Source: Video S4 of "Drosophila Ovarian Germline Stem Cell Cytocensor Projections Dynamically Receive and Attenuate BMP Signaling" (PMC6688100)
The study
The authors examine the cytoskeleton of germline stem cells in the adult fly ovary and its relation to BMP (Dpp) signals from the somatic niche (cap cells) at the anterior tip of the germarium.

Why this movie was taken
It is part of the basic description of F-actin in living early germ cells. Ovarioles from 3-5 day old females were dissected, held in a fibrin clot and filmed ex vivo by confocal microscopy at room temperature, without drug treatment. UASp-LifeAct.GFP (greyscale, brighter where F-actin is concentrated) is expressed only in the germline, so somatic niche cells are unlabelled and dark. Single panel; maximum projection over 1.5 µm, so only a thin slab is seen. Printed clock is min:s, 00:00 to 16:15, about 6.3 s per frame. Scale bar 5 µm. No cell is labelled in the frames.

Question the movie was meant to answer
How is F-actin arranged in the early germ cells next to the niche, and does cell outline change over minutes, where and how?

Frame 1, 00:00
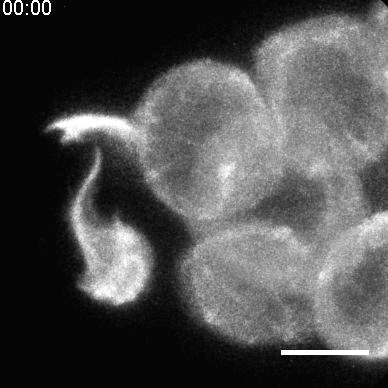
The germline stem cells sit at the anterior tip of the germarium, anchored by cadherin junctions to somatic cap cells. In this niche, short-range Dpp keeps the differentiation gene *bam* off; after division, a daughter displaced from the cap cells normally receives less signal and differentiates. The movie asks how these cells arrange their cytoskeleton, and whether their edges stay still or reach into the niche.

The reporter is listed as LifeAct but behaves more like GFP-tubulin: it fills the cytoplasm of germ cells about 8 µm across, spares darker regions that are probably nuclei, and does not outline cell borders as cortical F-actin would. The bright processes are therefore probably microtubule bundles. In this niche, stem cells are known to push microtubule-rich cytocensors between cap cells (PMC7941016). Here a broad, tapering protrusion about 5 µm long, with a ragged tip, abuts the nearest large cell and overhangs dark space probably filled by unlabelled niche cells. A bright spot deeper in the germ cells may be a centrosome, midbody or spectrosome.

A smaller bright body carries a slender process that ends just short of that protrusion. It is germline, but looks isolated; it may be part of another stem cell whose main body lies outside this thin slab. One frame cannot show whether either extension is growing, retracting or stable.

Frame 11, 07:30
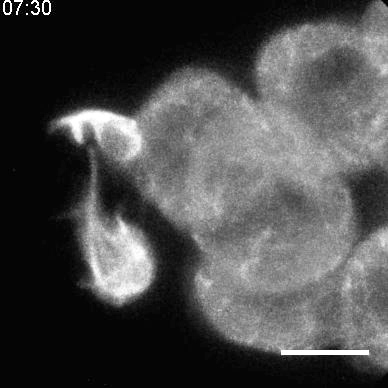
The bright structures at the niche are remodelling while keeping their overall reach. The broad protrusion's far tip barely moves, but its base hooks down gradually, thickens, and by 07:30 encloses a dimmer core about 2 µm wide in a bright rim, with short fingers hanging from its underside. Microtubules assembling or bending along the edge of a swelling lobe could do this. However, the neighbouring germ cells now overlap differently and the bright internal spot has left view, so tissue movement or focal drift may instead be bringing more of a rounded structure into the slab.

That separate rim weakens any claim that the protrusion comes from the large cell beside it; it may belong to another small, tubulin-rich germline body.

The lower body keeps its process but becomes more teardrop-shaped: the process straightens and broadens at its root, and fine spikes project from its sides. If the label is tubulin, even these slender spikes carry some of it, though actin may shape them unseen. The process tip now nearly meets the fingers above, though contact or fusion cannot be resolved.

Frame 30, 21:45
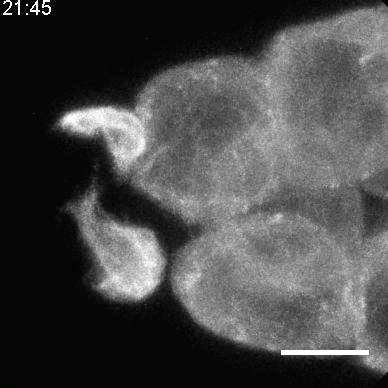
The lower body is withdrawing its long process in fits and starts while the broad protrusion above stays extended, so the two extensions differ in stability. The process spans the gap until about 12:00, then its end fades, and at 17:15 it is short and frayed. One frame later, at 18:00, it is a slim shaft again, about 1 µm longer, and holds until 18:45; by 21:45 a broad stub with a side spike and a faint wisp remains, over a rounder body. Microtubule growth and shrinkage are fast enough for such a rebound, though a shaft tilting through the slab would look the same. Overhead, the hanging fingers disappear by about 12:00 and the hooked base lengthens into a blunt point, while the far end retreats only slightly.

The protrusion's rimmed lobe persists as neighbouring cells shift and the lower large cell closes on the small body. That supports a separate germline body, although its bright core may also reflect higher reporter expression. Frames 45 s apart, by the clock, would miss quicker cycles.

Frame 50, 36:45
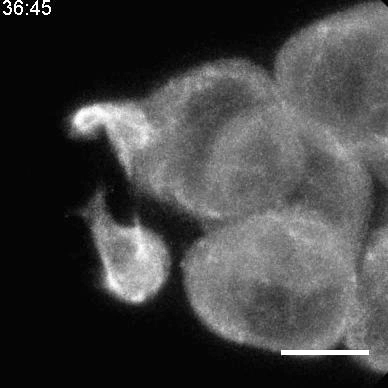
The lower body briefly rebuilds its process and then lets it fray, so its withdrawal was not final. The stub narrows into a single taper between 29:15 and 31:30, with a faint tip rising higher, then spreads by 34:30 into a broad, forked stub much like the one it began with. Microtubules probably gather into one bundle and splay again, although tilt could contribute. A fine spike about 1 µm long, faint at 29:15 and clear by 31:30, also rises from the side facing the large germ cells and persists. Its bright root runs into a band around a dim core, as expected if the spike's filaments are anchored in the body.

On the upper body, the blunt base sharpens into a narrow spike by about 31:30. Its end advances little, so the lobe probably narrowed around it more than new growth pushed it out. The far end stays extended until 34:30, then becomes rounded and slightly shorter. The lobe now blends with the large cell's edge, leaving its parent cell unresolved, since overlap in the slab would look the same. The large germ cells keep shifting and overlapping but send out no comparable extensions.

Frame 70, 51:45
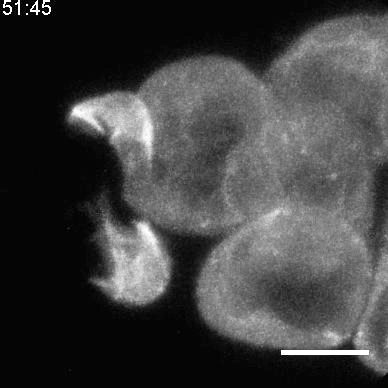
Both small bodies are redistributing signal, probably microtubules, along their edges while barely moving. In the upper body the downward spike is gone by 42:00, and its rounded far end sharpens into a point by about 46:30 with little gain in reach. A dense band then forms where the lobe meets the large germ cell, lengthening by 51:45. This sharp boundary weakens my earlier reading that the lobe blends with that cell: a separate, overlapping body fits better, though a fold of membrane remains possible.

In the lower body the fine spike varies in length, then from 49:30 gives way to a blunt corner backed by a thick band. Microtubules probably aligned beneath the membrane there, though tilting could present the edge side-on. The old stub thins to wisps as a new spike about 1 µm long appears on the niche-facing side.

The lower large cell touches this body at 42:00 and then draws away, so their approach was transient, probably tissue shifting.

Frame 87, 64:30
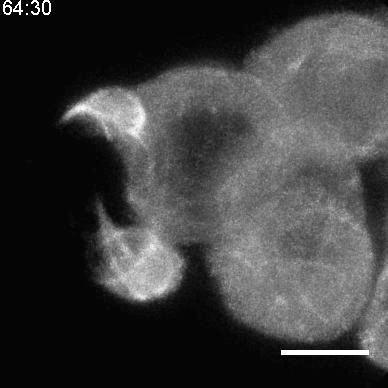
The small bodies are gathering their filaments into sharper, more coherent extensions at nearly constant reach. In the lower body, the wisps left by the old stub form one tapering process as early as 54:45, which is clean again at 58:30 and persists, shorter, at 64:30. Microtubules were probably rebundled or newly assembled there, so the thinning I described was not the end of this extension. Meanwhile the thick edge band loosens from about 56:15, the niche-facing spike shrinks after 60:45, and strands cross the body, suggesting redistribution from its edge to internal bundles.

In the upper body, the blunt tip narrows into a curved spike, gaining only about 0.5 µm. The boundary band shortens after 56:15 and curls around a rounding, compact lobe.

The large cell between them comes to meet the lower body, with faint streaks along its niche-facing edge, so a membrane connection remains possible. Bright fibres lie inside the lower large cell at 56:15. Its presumed nucleus nearly vanishes, then a smaller dim region appears; with neither a spindle nor a furrow, movement through the slab is likelier than mitosis.

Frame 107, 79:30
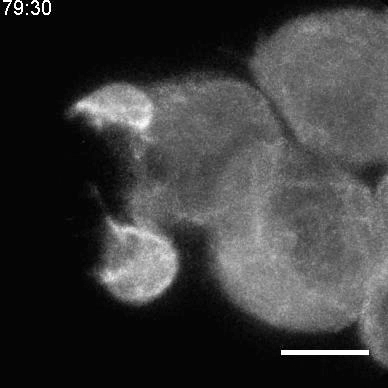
The lower body extends its process and then lets it thin, completing a grow-and-decay cycle within about 15 minutes. The process strengthens and lengthens to nearly 3 µm by 72:00, then dims until only a faint wisp remains at 79:30. Because it loses signal along its length before losing much reach, fewer microtubules in the bundle are likelier than the shaft being reeled in, although it could also be tilting out of the slab. Meanwhile the body rounds up, forming a smooth rim toward the large germ cells and a dense patch at the opposite corner, which bears a short spike.

The upper body's boundary band straightens into a pointed edge until about 74:15, then shortens around a rounded lobe as its spike blunts, losing roughly 0.5 µm.

Inside the lower large cell, fine fibres cross the cytoplasm and border a broad presumed nucleus that returns to view. This interphase-like network, without spindle or furrow, supports movement through the slab over mitosis. A gap opens between large germ cells from 77:15, probably from tissue shifting, while the middle cell stays against the lower body.

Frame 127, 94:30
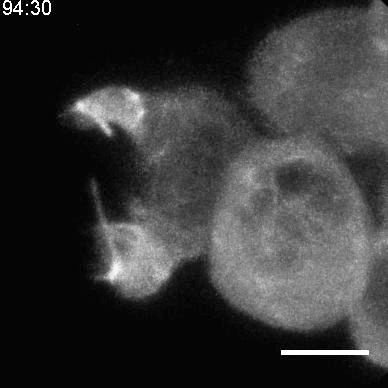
The lower body rebuilds its process where only a wisp remained, so the decay I described was not the end of this extension. The shaft regains signal by 84:45, curves at 87:00, then straightens to nearly 3 µm by 89:15 and stays extended at 94:30, slightly shorter. Its line now continues through the body to the dense patch at the opposite corner, suggesting a long microtubule bundle anchored deep in the cell, while the rim facing the large cells loosens. Tubulin was probably added along the surviving remnant, though a shaft tilting back into the slab would look similar.

The upper body carries short fingers on its niche-facing underside from about 81:00; one is a distinct spike by 89:15, about 1 µm long, and persists as the boundary band breaks into patches. Its far point hardly moves.

The middle cell broadens against the lower body and is now only a little over half as bright as the lower large cell, perhaps because less of its cytoplasm lies in the slab. The lower large cell becomes a smoother oval, and its presumed nucleus gives way to several dim pockets laced by fibres. With no spindle visible, movement through the slab explains this better than mitosis.

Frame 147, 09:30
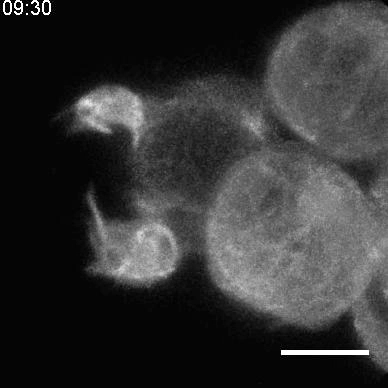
The lower body keeps its niche-side process while its opposite end goes through a faster shape change (the two-digit clock has rolled over, so 09:30 is 109:30). The rebuilt process looks weak at 99:45, then persists at roughly 2.5 µm and thickens, consistent with more microtubules joining the bundle. The rear corner sharpens toward the lower large cell from 96:45, carries a bright tip at 104:15 and reaches that cell by 107:15. By 109:30 the point has gone, and a rimmed lobe about 2 µm wide lies there. Recoil and rounding of the corner could do this, but the middle cell's presumed nucleus and the upper large cell's rim sharpen simultaneously, so a focal shift probably contributes.

The upper body adds a second downward spike beside the middle cell, clear by 107:15. With the first spike it frames an arch, probably around unlabelled niche tissue.

The lower large cell shows a broad presumed nucleus at 99:45, later crossed by fine fibres, and no spindle or furrow, arguing against mitosis. A bright focus appears at the middle cell's far edge by 109:30; it may be a microtubule-organizing site or a midbody left from an earlier division.

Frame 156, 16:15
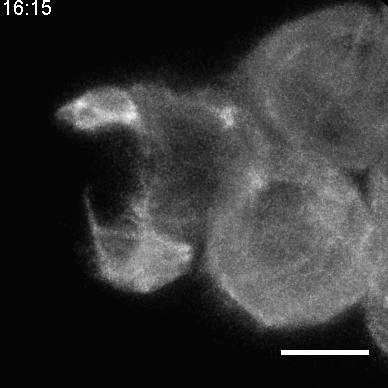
The lower body keeps its niche-side process at a nearly steady 2-2.5 µm up to 116:15, and the shaft now runs into a continuous bright line down the body's edge, supporting a microtubule bundle anchored along the cell's side. At the opposite end, the rimmed lobe is already coming to a corner at 111:00 and dissolves into a broad wedge with a bright tip. Such a brief lobe favours movement through the slab over the recoil I suggested, though fast remodelling remains possible.

The upper body's second spike lasts until 112:30 and is gone by 114:00, breaking the arch, while signal gathers along its niche-facing edge and the far end stays extended. Short projections thus turn over within minutes while overall reach changes little.

The middle cell's niche-facing edge now runs into the lower body, strengthening the case for a membrane connection, though overlap could look the same. At its other side, bright foci and a bright streak mark the border with the lower large cell from about 112:30; they might be microtubules linking recently divided sisters, but no division was seen. Curved fibres surround the lower large cell's rounded presumed nucleus, and no spindle or furrow forms.

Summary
Germline stem cells normally sit against somatic cap cells, whose short-range Dpp keeps *bam* off. The reporter, listed as LifeAct, most likely is GFP-tubulin: it fills the cytoplasm, spares presumed nuclei, forms fine fibres (56:15, 105:45) and does not outline cell borders. Two smaller, brighter germline bodies border a dark space probably filled by cap cells. The clock passes 99:59, so the movie lasts about 116 minutes, at 45 s per frame.

The upper body keeps its reach while its outline changes: a broad protrusion at 00:00, a hooked lobe by 21:45, a curved spike at 64:30, a distinct niche-facing spike by 89:15 and a second spike that vanishes between 112:30 and 114:00. The lower body repeatedly loses and reforms one process: long at 00:00, frayed at 17:15, slim again at 18:00, a stub at 21:45, a taper at 29:15-31:30, wisps by 51:45, a single process by 54:45, nearly 3 µm at 72:00, a wisp at 79:30, rebuilt by 89:15 and kept to the end. Microtubule assembly, bundling and loss probably drive these cycles. The large cells mostly shift and overlap, and none forms a visible spindle or furrow.

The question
For F-actin the movie probably gives no answer, because the label does not behave like an F-actin reporter. For cell outline it does: large cells stay smooth, while niche-side processes and spikes extend, thin, rebundle and regrow within minutes (54:45-94:30), with little net change in the upper body's reach. The lower process fits the microtubule-rich cytocensors that stem cells send between cap cells (PMC7941016), which Dpp induces and which receive and dampen its signal (PMC12415295). If the label is LifeAct after all, the shape changes stand but the filaments would be actin.

The movie does not settle whether the two bodies are separate cells or parts of stem cells joined outside the slab. Nor does it show contact with cap cells, which are unlabelled, or any role in Dpp signalling. With a 1.5 µm projection, tilt and focal drift can mimic growth or loss; overall signal falls by about a third, so slow dimming may be bleaching; and events faster than 45 s are missed.

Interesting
1. The lower body's process regrows where its wisp remained (79:30-89:15). A surviving microtubule bundle, or a fixed polarity site, may template regrowth. Confidence is moderate, because tilt could mimic it. Fast volumetric imaging with a membrane marker and a growing-end marker such as EB1 would test this.

2. The process continues into the body, reaching a dense patch at its opposite corner (94:30) and later a line along its edge (116:15). The bundle may be anchored there, resisting withdrawal. Confidence is low to moderate, because projection can align separate structures. Locating centrosomes and laser-cutting the bundle would test it.

3. The small bodies are brighter than the large cells, but by late in the movie the lower one exceeds its larger neighbour only slightly (about 1.1-fold), while the middle cell is roughly half as bright as that neighbour and its edge runs into the lower body. They may be microtubule-rich ends of stem cells, or separate germ cells with higher expression. Confidence in the early contrast is high, in its cause low. Mosaic membrane labelling, tubulin with phalloidin staining, and *bam* and spectrosome markers would distinguish these.

